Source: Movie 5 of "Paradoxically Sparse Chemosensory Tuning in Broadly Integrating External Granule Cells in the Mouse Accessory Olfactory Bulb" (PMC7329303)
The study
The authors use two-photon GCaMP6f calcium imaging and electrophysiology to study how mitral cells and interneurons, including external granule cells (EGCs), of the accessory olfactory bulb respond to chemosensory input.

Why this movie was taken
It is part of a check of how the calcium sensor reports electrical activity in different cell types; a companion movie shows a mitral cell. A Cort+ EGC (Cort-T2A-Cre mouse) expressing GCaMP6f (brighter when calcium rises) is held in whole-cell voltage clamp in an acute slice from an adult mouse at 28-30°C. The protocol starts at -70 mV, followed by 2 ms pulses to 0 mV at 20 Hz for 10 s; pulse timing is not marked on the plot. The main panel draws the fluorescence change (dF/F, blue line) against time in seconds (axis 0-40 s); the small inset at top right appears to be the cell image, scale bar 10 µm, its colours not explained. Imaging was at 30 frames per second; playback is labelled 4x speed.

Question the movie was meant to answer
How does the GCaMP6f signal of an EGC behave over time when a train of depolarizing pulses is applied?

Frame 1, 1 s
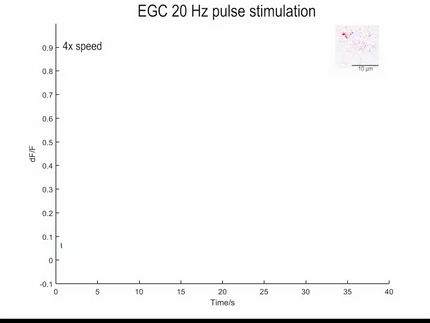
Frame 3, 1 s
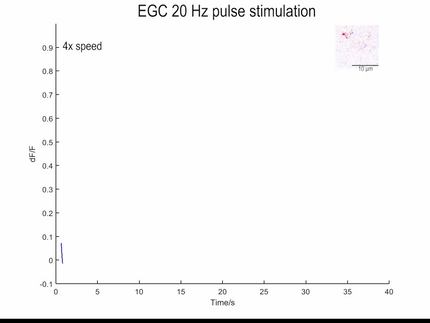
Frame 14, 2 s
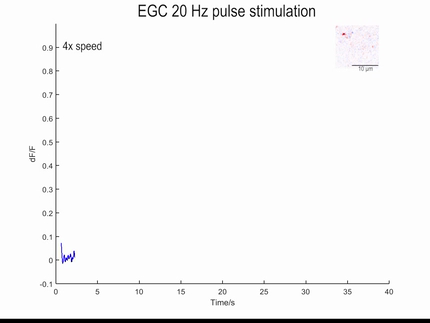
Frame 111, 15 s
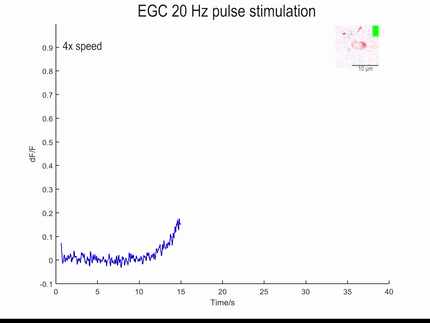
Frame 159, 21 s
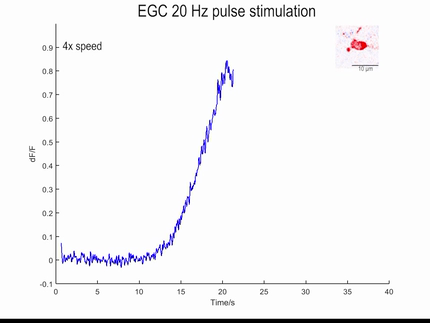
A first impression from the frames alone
Delayed, upward-curving calcium rise under identical pulses. Seen: the corner marker, which probably flags the pulses, starts at about 10.6 s, but dF/F stays near zero until about 12 s (some 25 pulses). It then reaches about 0.07 at 13 s and 0.17 at 15 s, and climbs at about 0.12-0.13 per second from 16 s. Inference: constant influx cleared with the observed decay (halving in about 4.5 s) should rise fastest at first and bend over, which is the opposite shape. Established: GCaMP6f binds calcium cooperatively, which can hide low calcium and curve the rise. Saturating native buffers, facilitating calcium channels or calcium-induced release could do the same. If the sensor is not the whole cause, the EGC would act as a threshold integrator that ignores about 1 s of activity and responds to sustained trains.

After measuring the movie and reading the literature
Slow calcium-sensor onset mostly fits sensor cooperativity
In one external granule cell driven 20 times a second the calcium-sensor signal starts small and curves upward, and steady calcium entry read through a cooperative sensor reproduces most of that shape, although calcium itself was not measured.

No calcium current, linear dye or store block exists for this recording, so the cause cannot be tested directly. What can be tested is the shape of one trace from one external granule cell (EGC).

The shape is real. The marker spans exactly ten seconds (frames 77-154), so it flags the train. The signal first holds above noise at 1.44 s, about 29 pulses, steepens to about 0.12 per second and peaks as the train ends. The inset cell agrees. The first second is probably not silent: its mean, 0.0119, exceeds all 65 overlapping baseline windows, maximum 0.0083. So 'stays near zero' is a matter of detection.

The first reader argued that constant influx should bend the other way. That holds for a linear sensor. GCaMP6f is cooperative, Hill about 2-3, and supralinear in bursts. Constant influx and exponential clearance read through a fixed power of 2.27 fit rise and decay with rms 0.016, against 0.087 for a linear sensor, and predict detection at 1.35 s. Fitted to the rise only, it predicts the decay better than the linear sensor, 0.077 against 0.44.

Several results go against a sensor-only account. For the mitral cell in Movie 4 the cooperative model without buffer fits badly, and a delayed linear sensor does better; its rise-only fit does not predict the decay better than linear. Early EGC log-log slopes are 1.5-1.7 or less, below 2.27. The paper describes the first 20 current-clamp spikes as nearly linear, and its Fig. 6B mitral trace has no foot. Adding a saturable buffer to the cooperative sensor fits both cells, 2 of 2 (rms 0.014 and 0.029), and beats buffer with a linear sensor in both. Buffer is thus a likely partner; the pipette held 2 mM EGTA, but its role is inferred. Modest facilitation of influx, about 28%, remains possible and cannot be told from a slightly higher exponent.

The idea of a cell that ignores a second of activity is not supported. In Movie 6 an undialysed EGC reached about 0.68 dF/F after a short spike group, and in 8 EGCs about two spikes passed 0.1. The paper's threshold model concerns spiking.

The paper reports slower EGC rises, 6 of 17 EGCs without a plateau, and plots a similar foot in Fig. 6B, without discussing lag or curvature. What is left is a measurement of an ordinary sensor effect in one dialysed cell.

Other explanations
1. Saturable buffer (EGTA or native) as the main cause: about 12%. For: needed to fit the mitral cell well. Against: with a linear sensor it leaves EGC rms 0.030 against 0.014-0.016. Buffer and cooperativity together cannot be separated here.
2. Facilitating channels or calcium release as a material part: about 12%. For: adding influx growth of 28% over 6 s lowers rms from 0.0159 to 0.0139. Against: freeing the exponent does as well with one parameter fewer (BIC -2718 against -2707); with a linear sensor the facilitation hits its upper bound and still fits worse, 0.021.
3. True pulses later than the marker, or a plotting artefact: about 3%. Against: 10.0 s span, peak at 20.5 s, mitral cell responds early with the same marker, inset agrees.
4. A biological threshold integrator of calcium that ignores 1 s of activity: about 3%. Against: first 0.9 s is above every baseline window; cell-attached EGC in Movie 6 (1 of 1 cell) reached about 0.68 dF/F within about 0.4 s of a short spike group (spike ticks merge, so the count is approximate); paper: 1.88 spikes to pass 0.1, 8 cells. The paper's own 'threshold integration' (Fig. 7E) concerns spiking from many mitral inputs, not calcium build-up.

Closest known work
Nearest: PMC7329303 (source, opened): same recording and a similar plotted trace, slower EGC rise and missing plateau reported; lag and curvature not analysed.
PMC5138832 (opened): GCaMP6f-type sensors cooperative, Hill about 2-3; purified protein, not EGCs.
PMC12045362 (opened, preprint): GCaMP6f supralinear for brief bursts; in boutons, and pair supralinearity gone beyond 100 ms, whereas here build-up lasts seconds.
PMC6712203 (opened by keyword): AOB interneuron physiology; no EGC calcium-current measurement in passages shown.
PMC8060029 (opened, keywords unmatched) and PMC8560957 (abstract only): background.
Left as new: only the quantification of lag and curvature in one cell.

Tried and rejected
Linear sensor with constant influx, with free delay, with facilitation and with saturable buffer: all fit the EGC worse. Moving the onset does not restore an exponent near 1. Hill with resting calcium collapsed to the power law for the EGC. Cooperative sensor without buffer was rejected for the mitral cell. My earlier wording that the buffer-only rival was unlikely preceded its test; it has now been fitted. Buffer fits have many parameters, some at bounds. Points from a digitized plot are correlated, so BIC gaps are overstated. Fig. 6B was read by eye.

